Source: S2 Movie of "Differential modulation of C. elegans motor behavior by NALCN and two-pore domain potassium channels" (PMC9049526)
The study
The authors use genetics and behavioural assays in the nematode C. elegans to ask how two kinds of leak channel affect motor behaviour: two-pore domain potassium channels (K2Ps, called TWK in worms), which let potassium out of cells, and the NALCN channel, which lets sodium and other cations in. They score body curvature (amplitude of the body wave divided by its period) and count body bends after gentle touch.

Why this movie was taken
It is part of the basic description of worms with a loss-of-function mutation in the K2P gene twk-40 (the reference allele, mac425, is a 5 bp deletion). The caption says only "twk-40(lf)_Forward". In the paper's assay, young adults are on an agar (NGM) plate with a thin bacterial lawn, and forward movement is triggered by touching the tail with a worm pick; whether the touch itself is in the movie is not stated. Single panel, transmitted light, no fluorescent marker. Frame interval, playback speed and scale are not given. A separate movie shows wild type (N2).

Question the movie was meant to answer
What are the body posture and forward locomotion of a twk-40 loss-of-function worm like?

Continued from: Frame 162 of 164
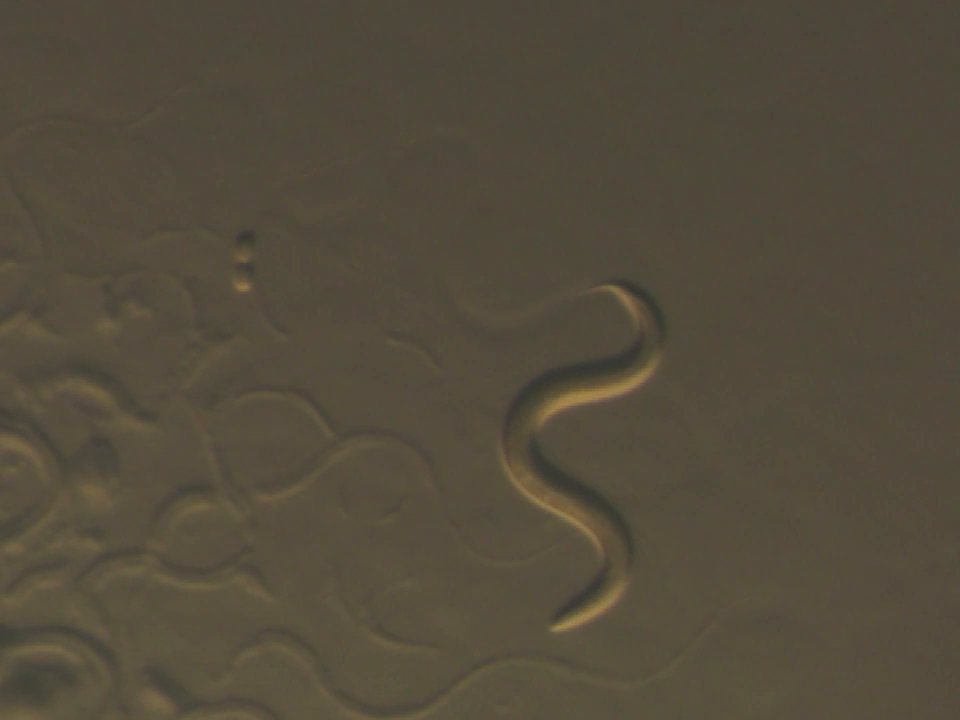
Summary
The mutant crawls forward throughout without a visible reversal, so its forward motor circuit works without TWK-40. Head muscle alternates between dorsal and ventral flexion, and probably B-type motor neurons and stretch feedback pass each bend backward to make thrust. At frame 1 the body already holds three alternating bends of about 130 degrees. The head starts to leave the first deep bend near frame 20, has formed the second by 55, begins to switch near 59, builds the third by 85, carries it past a half-turn (about 215 degrees near 97) and begins to switch near 98–100. The fourth is broad by 134; the next switch starts near 135, and the fifth bend is still growing at 162. Each bend therefore holds the head for about 35–40 frames. It stays nearly fixed on the agar while the trunk slides through it. The worm covers roughly one and a half body lengths along its track, but the head ends only about three-quarters of a body length from its start. Lost potassium leak could strengthen motor drive, but neuronal activity is not visible here.

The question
Together with the N2 movie, the movie answers the question for this worm. The twk-40(lf) worm moves forward in a coordinated way: bends alternate, propagate to the tail and produce steady advance with little slip (frames 1, 55, 85, 134, 162). Its posture is loopy. Fully formed bends turn the body by about 130–215 degrees, against about 55–110 in the N2 worm, and head and tail lie only 0.43–0.69 of a body length apart, against about 0.85 in N2. This is not a limp, fixed-coil or fainting worm. Its rhythm also looks slower: the head switches side about every 40 frames, against about 20 in N2, and it covers about half as many body lengths per frame. This holds only if both movies play at the same rate, which is not stated. One worm of each genotype, on plates with different track patterns, cannot establish the mutant phenotype, and neither the touch nor the affected cells are seen.

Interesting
1. The path veers toward the side of the first, third and fifth bends by about 75 degrees, and the first and third bends stayed deeper (about 170 and 190–200 degrees) than the second and fourth (both near 140 once settled). TWK-40 loss might bias dorsoventral drive, or the worm may simply be steering. The curved path is clear, the cause very uncertain. Identify the vulval side and measure curvature in many mutant and N2 worms.

2. Head flexion often pauses or partly straightens before deepening (frames 37, 85, 134, 162). In wild type, SMD neurons drive fast head-casts nested in the slower body rhythm, and slower body cycles leave room for more of them (PMC7014571). The steps could therefore follow from a slow cycle rather than from TWK-40 loss in head neurons. I am fairly sure of the pattern, not of its cause. Compare head kinematics at matched speeds, then image or silence SMD.

3. The first four bends each opened by about 15–35 degrees as the head counter-flexed, then largely kept their shape as the trunk entered. The anterior body may therefore set the depth, with the cord relaying it unamplified, although gripping grooves in agar could also preserve it. I am moderately sure. Restore TWK-40 separately in head and cord neurons, and test swimming worms.

